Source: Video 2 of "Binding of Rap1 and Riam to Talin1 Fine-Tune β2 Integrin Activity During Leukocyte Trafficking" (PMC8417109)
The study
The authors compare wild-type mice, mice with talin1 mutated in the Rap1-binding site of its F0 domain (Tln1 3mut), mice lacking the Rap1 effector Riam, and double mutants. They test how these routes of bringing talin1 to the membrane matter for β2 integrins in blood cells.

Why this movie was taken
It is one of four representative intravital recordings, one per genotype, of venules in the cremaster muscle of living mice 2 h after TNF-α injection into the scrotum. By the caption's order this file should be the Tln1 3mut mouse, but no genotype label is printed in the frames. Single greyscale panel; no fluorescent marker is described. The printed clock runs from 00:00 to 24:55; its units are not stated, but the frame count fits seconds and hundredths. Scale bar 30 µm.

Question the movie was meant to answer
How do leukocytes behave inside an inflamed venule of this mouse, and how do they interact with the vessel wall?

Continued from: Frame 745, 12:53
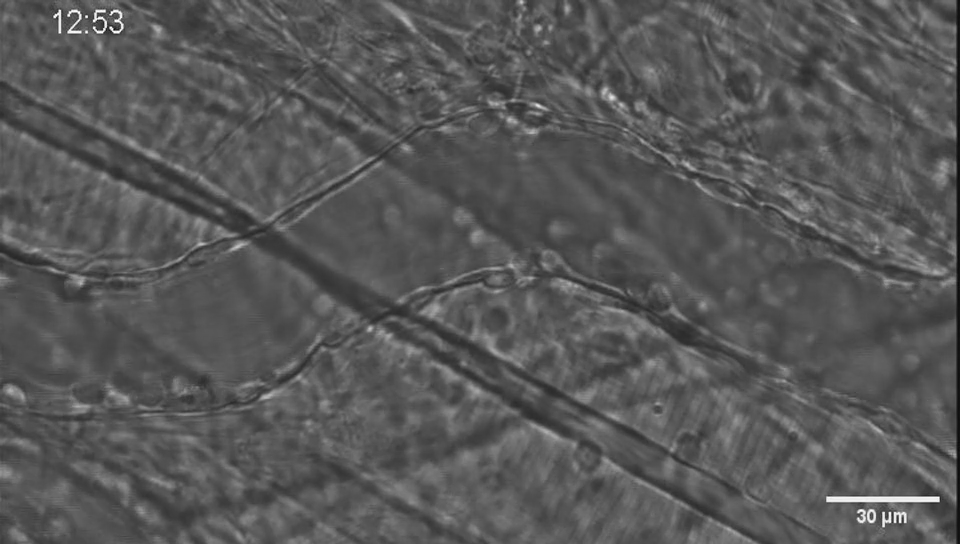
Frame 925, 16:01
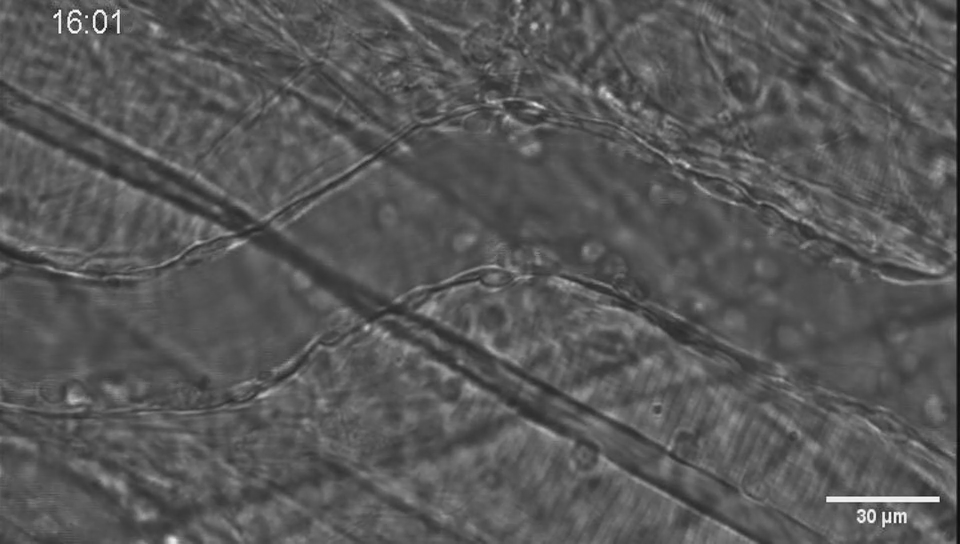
The endothelium retains one leukocyte almost in place at the lower crest while others give ground, so firm holding and slow rolling coexist on the same stretch of wall. The crest cell advances about 4 µm in 188 clock units (7.5 s, about 0.5 µm/s) relative to the oval wall body, which stays fixed, again favouring an endothelial nucleus or pericyte. A second cell shows beside it by 15:30; both look hazier at 16:01, probably from a depth change rather than release.

The cell on the slope upstream gives way only slowly and becomes indistinct. A paler cell beside it by about 13:56 slides ahead and is probably the round cell lying about 9 µm downstream by 14:58. At the upper-wall trough a cell moves about 9 µm in 32 units (7 µm/s) and is later gone, fitting slow rolling.

The lower-wall group rearranges too much to track individual cells. Beneath the upper wall, one round cell rolls about 60 µm in from upstream between 13:59 and 16:01 (12 µm/s), reaching the crest just as another follows it. Selectin support persists along that path, with less braking than at the lower crest. No cell is seen crossing the wall.

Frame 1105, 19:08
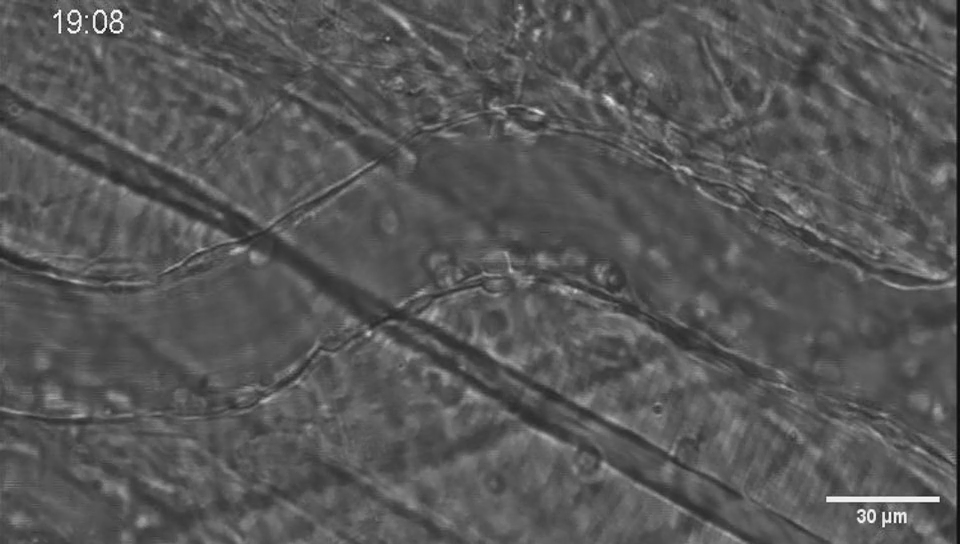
The endothelium keeps recruiting leukocytes onto the lower crest, where unequal rolling packs them into a row. One cell slides past the fixed oval wall body at roughly 3 µm/s from 16:32 to 18:06, reaches a slower cell ahead (about 1 µm/s), and then gains only about 2 µm in the last 62 clock units (0.8 µm/s). As with the bend pair, contact probably adds to the braking.

Upstream of them, the rear cell of another pair is close to arrested, moving about 2 µm in 187 units (7.5 s, 0.3 µm/s), while its neighbour moves 4–5 µm. By 18:37 a thin line slopes from the rear cell's upstream side to the wall. It could be a stretched membrane tether or a crawling cell's tail, though a wall edge could mimic it.

The round cell that reached the upper crest at 16:01 keeps rolling along the upper wall in uneven steps. Its path runs through 18:06 to the crossing strand at 19:08, about 30 µm in 2.5 s over that last stretch (12 µm/s), fitting selectin rolling. Braking by β2 integrin therefore still looks uneven, and no cell is seen crossing the wall.

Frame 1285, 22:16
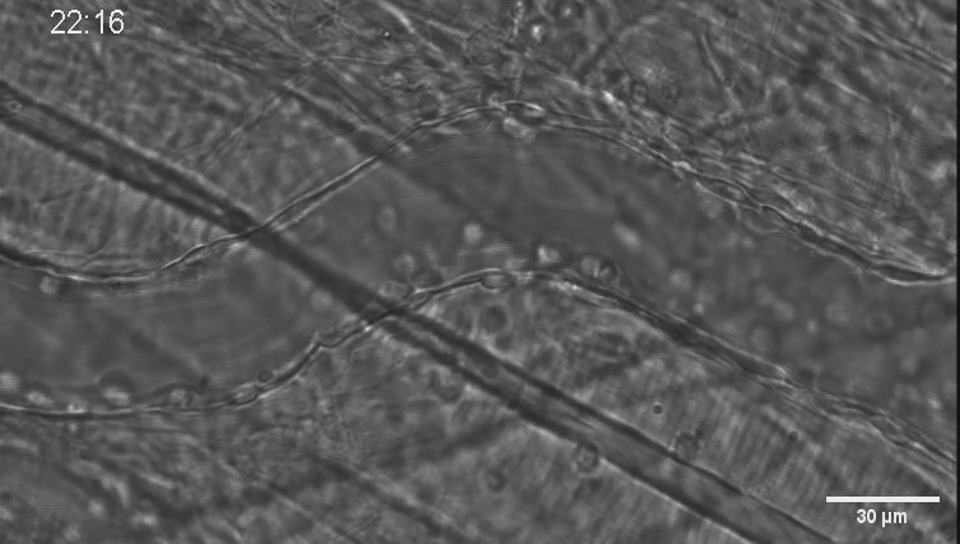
The endothelium is again letting one leukocyte slip and then braking it, while others nearby hold. The cell beside the crossing strand moves about 18 µm along the upper wall from 19:08 to 21:13 (5 s, 3.6 µm/s). It then slips about 25–27 µm farther downstream by 21:45 (roughly 20 µm/s) and covers another 11 µm by 22:16 (9 µm/s). The path along the wall is continuous, so this is very probably one cell repeating the earlier skip-and-brake: bonds probably failed faster than active β2 integrin could reinforce them.

At the lower crest, the rear cell of the nearly arrested pair moves only about 3 µm in 188 clock units (7.5 s, 0.4 µm/s). The sloping line on its upstream side is still visible at 21:45, about 7.5 s after it was first seen. That duration does not exclude a membrane tether bearing drag, and a cell's tail or a wall edge remains possible. The front of the crest row has moved downstream, opening a gap. No cell is seen crossing the wall.

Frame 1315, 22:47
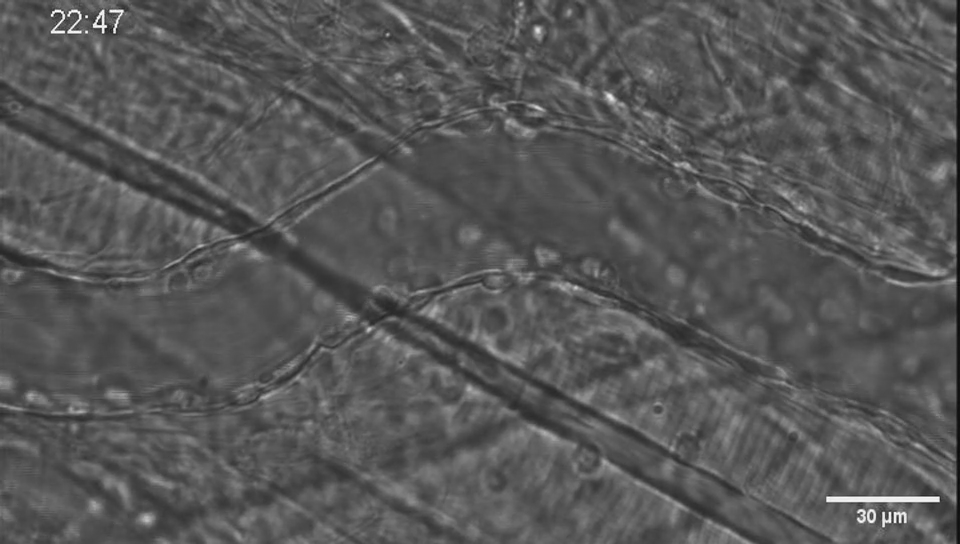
The endothelium keeps braking the leukocyte that slipped earlier while holding two others just upstream. The rounded cell under the upper wall covers about 9–10 µm in 31 clock units (1.2 s, 8 µm/s on average), with a spurt near 11 µm/s around 22:25–22:32, then falls to roughly 2–3 µm/s with no neighbour visible ahead. This stepwise slowing fits selectin bonds increasingly reinforced by active β2 integrin, presumably through residual talin1 recruitment, which is not visible here.

Beside the crossing strand, two round cells become distinct from 22:22. Faint outlines there at 22:16 suggest they were already attached and came into focus, so this need not be new capture. From 22:22 the front one moves about 2 µm and the rear one 3–4 µm in one second, bringing them nearly into contact.

Across the lumen, the lower-wall group stays within about 1 µm. A cell beneath the upper wall past the crest, upstream, is rolling in from farther upstream, covering roughly 10 µm, so it had already been captured. No cell is seen crossing the wall.

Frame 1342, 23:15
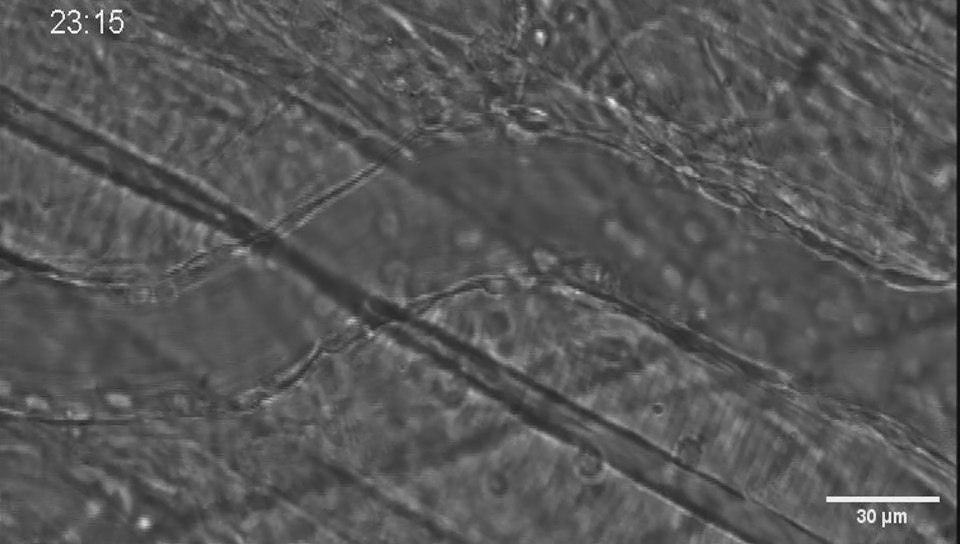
The endothelium keeps a firm hold on the lower-wall leukocytes while the upper-wall pair beside the crossing strand loosens again. At the lower crest, the wedge-shaped cell and the clustered cell just upstream stay within about 1 µm of the fixed oval wall body over 28 clock units (1.1 s), as does the lower-wall group farther downstream. The wedge shape persists, which would fit a spread or polarised cell, but 1 µm of travel is too little for rolling to turn it. It probably holds through active β2 integrin, though integrin is not visible.

Under the upper wall, two rounded outlines at 23:15 lie about 10 µm downstream of the earlier pair. The leading one lies on an unbroken path along the wall, at about 9 µm/s compared with 2–4 µm/s before, as expected if bonds broke and faster selectin rolling resumed.

The tissue is jolted at 22:50 and again at 23:15. The leading cell's faintness at 23:15 is therefore not evidence of release, and the identity of the second cell remains uncertain. No cell is seen crossing the wall.

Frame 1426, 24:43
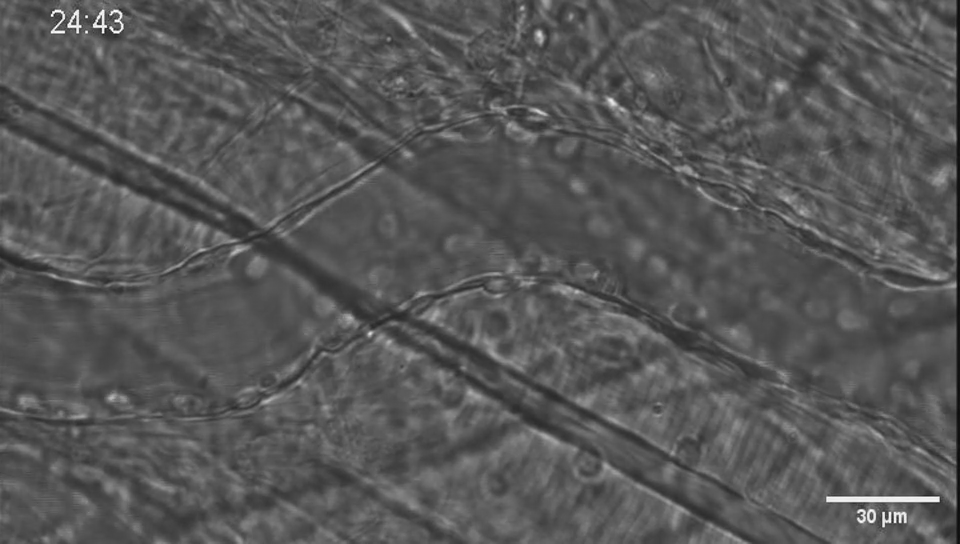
The endothelium lets leukocytes move at very different speeds on the same stretch of inflamed wall. A round cell, probably on the vessel's roof or floor, travels about 33–35 µm in 88 clock units (3.5 s). It averages about 6 µm/s until 23:43, then moves at 11–13 µm/s, passing cells that move about 5 µm in the same time (1.4 µm/s). Flow is probably similar for all of them, so the difference probably lies in their bonds: selectin rolling in the fast cell, more active β2 integrin in the slow ones. Local ligand density could also contribute.

Under the upper wall, a cell past the crest covers about 15 µm from 23:31 in uneven steps (5 µm/s on average). At the lower crest, the two tracked cells move only 2–3 µm, and most of the downstream group holds within 1 µm.

The upper-wall pair has left the trough by 24:43, supporting the loosening suspected earlier, while another cell now sits beside the crossing strand. A ring-like cell newly distinct upstream of the lower crest from about 24:33 may be a fresh capture. No cell is seen crossing the wall.

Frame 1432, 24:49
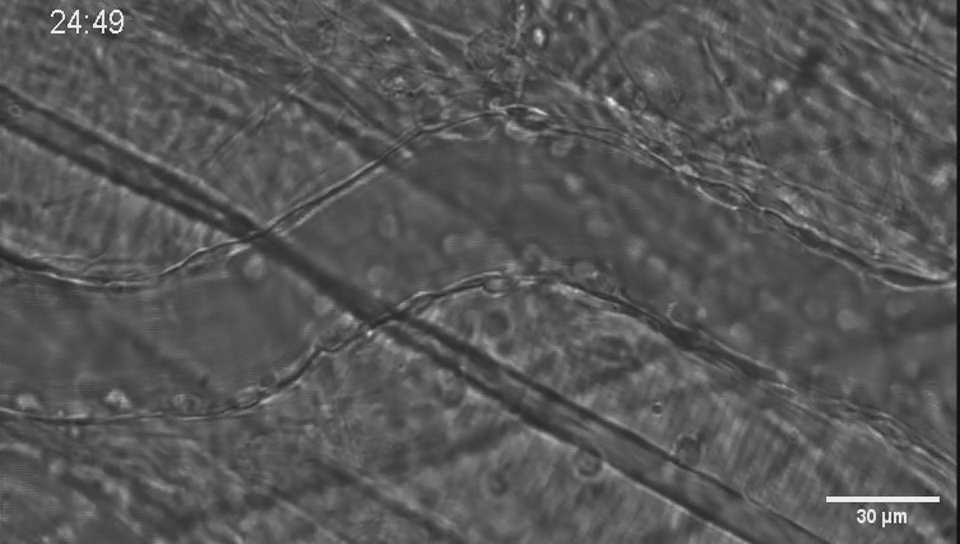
The leukocytes keep their attachments through another brief tissue jolt, and the wall sorts them into slow and nearly still cells as before. Venule and muscle are displaced together by about 1.1–1.4 µm at 24:46 and are back close to their starting position by 24:49. The wedge-shaped crest cell and the cell beside the crossing strand end within about 0.5 µm of where they began, as does the downstream lower-wall group. The small jolt therefore did not visibly strip these cells off; because cells and wall move together, this says little about how strongly they are bound.

The cell under the upper wall just past the crest still moves, advancing about 2 µm in six clock units (0.24 s, roughly 8 µm/s). This continues its earlier uneven drift and fits selectin rolling with only partial braking. So short a window cannot separate arrest from the 1–2 µm/s slow rolling of the others. No cell is seen crossing the wall.

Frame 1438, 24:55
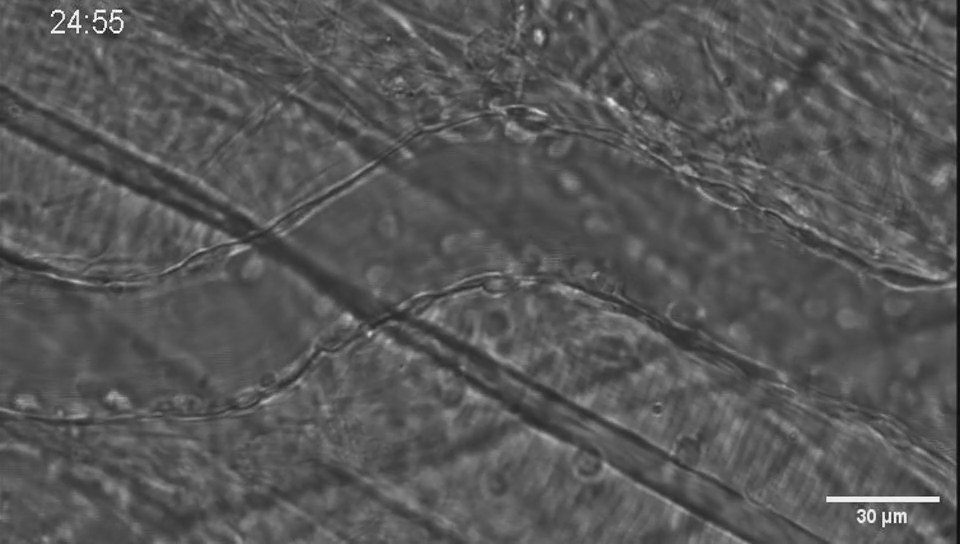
The endothelium ends the recording as it began, keeping many leukocytes on the wall but fully stopping few. Over these six clock units (0.24 s) the lower-wall group stays within about 0.5 µm, while the cell beside the crossing strand slides about 1.5–2 µm downstream (roughly 7 µm/s), so its near-standstill at 24:49 was only a pause. The cell past the upper crest advances about 1 µm, slower than before.

A small rounded body also appears by 24:55 against the downstream side of a held lower-wall cell. It could be a leukocyte newly engaging the wall, or one moving into focus; several cells around the lower crest change sharpness, so I would not count capture or release there.

Across the movie, selectin capture and slow rolling appear to persist, while arrest is uneven and often temporary. This would fit limited talin1 delivery to β2 integrins with some remaining, perhaps through Riam, but one unlabelled vessel cannot show it. No cell is seen crossing the wall, and about one minute of recording is too short to judge emigration.

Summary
TNF-α-inflamed endothelium captures leukocytes, probably on selectins, and brakes them, probably with talin1-dependent β2 integrins; none of these molecules is visible. Leukocytes on both walls move in one direction, so this is mainly slow rolling with flow. Round cells already line the lower wall at 00:00, and others arrive along both walls later (08:50, 13:59–16:01, 24:33). Holding strength varies between cells and over time. The teardrop cell barely moves from 03:00 to 04:18, yet slides about 7 µm after 10:55. An upper-wall cell moves slowly, skips about 15 µm between 04:58 and 05:11, then slows by 06:20. At 23:15–24:43 one cell travels about 33 µm past neighbours covering 5 µm.

The clock probably counts video frames at 25 per second. It gains 25 units per 24 file frames, and the tissue jolts every 16–28 units, which fits breathing if a unit is 0.04 s. The whole recording then lasts about one minute. Most wall cells move at roughly 1–3 µm/s and slipping cells at 10–27 µm/s. In other work, controls in this TNF-α model averaged 3.4 µm/s, and blocking a signal that activates β2 integrins raised this to 7.2 µm/s (PMC4411303).

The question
Partly answered. Leukocytes in this vessel engage the wall, roll slowly along it at unequal speeds, and often slow without stopping lastingly. Wall contact shows at 03:00, 09:55, 22:16 and 24:55; slipping and renewed braking at 04:58–06:20, 09:24–10:26 and 21:13–22:47; unequal speeds at 23:15–24:43. One crest cell comes close to arrest, moving about 5 µm from 16:01 to 22:16. No crossing of the wall was seen, but a minute is too short to judge that.

Among the companion movies, the first (wild type by caption order) has a clearer lumen with fewer rolling cells. The third (Riam-deficient by that order) is crowded with cells rolling about as slowly as here. In the fourth (double mutant) cells roll several times faster, typically 8–10 µm/s. That ordering fits each single loss leaving enough talin1 delivery for slow rolling and the double loss removing much of it. Each is one vessel, with unknown flow and no printed genotype, so this cannot assign a defect. That needs confirmed genotypes, flow speed, and rolling and arrest counts across vessels.

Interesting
Upper-wall leukocytes skip and are braked again: one with no neighbour ahead (04:58–06:20), another at 21:13–22:47. Adhesive bonds may fail in clusters and re-form. I am confident of the motion, which is continuous, but not of the cause. A breathing jolt just precedes the first slip, yet most jolts release nothing. Tracking labelled neutrophils with and without β2- or E-selectin-blocking antibody would test it.

Some held cells taper upstream (03:00–04:18), and one carries a sloping line (18:37–21:45, about 7.5 s). These could be membrane tethers bearing drag, or cell tails. Confidence is moderate for the teardrop and low for the line, which could be wall edge. Membrane-labelled high-speed imaging, with flow briefly stopped, should show whether they recoil.

Moving cells slow after reaching slower ones (09:55–10:26, 11:23–12:50 and 16:32–19:08), although another apparently passed its neighbour by 03:53. Crowding may add to apparent adhesion. Confidence is moderate; comparing speeds before and after many contacts, against isolated cells at matched sites, would separate queueing from sticky wall patches.

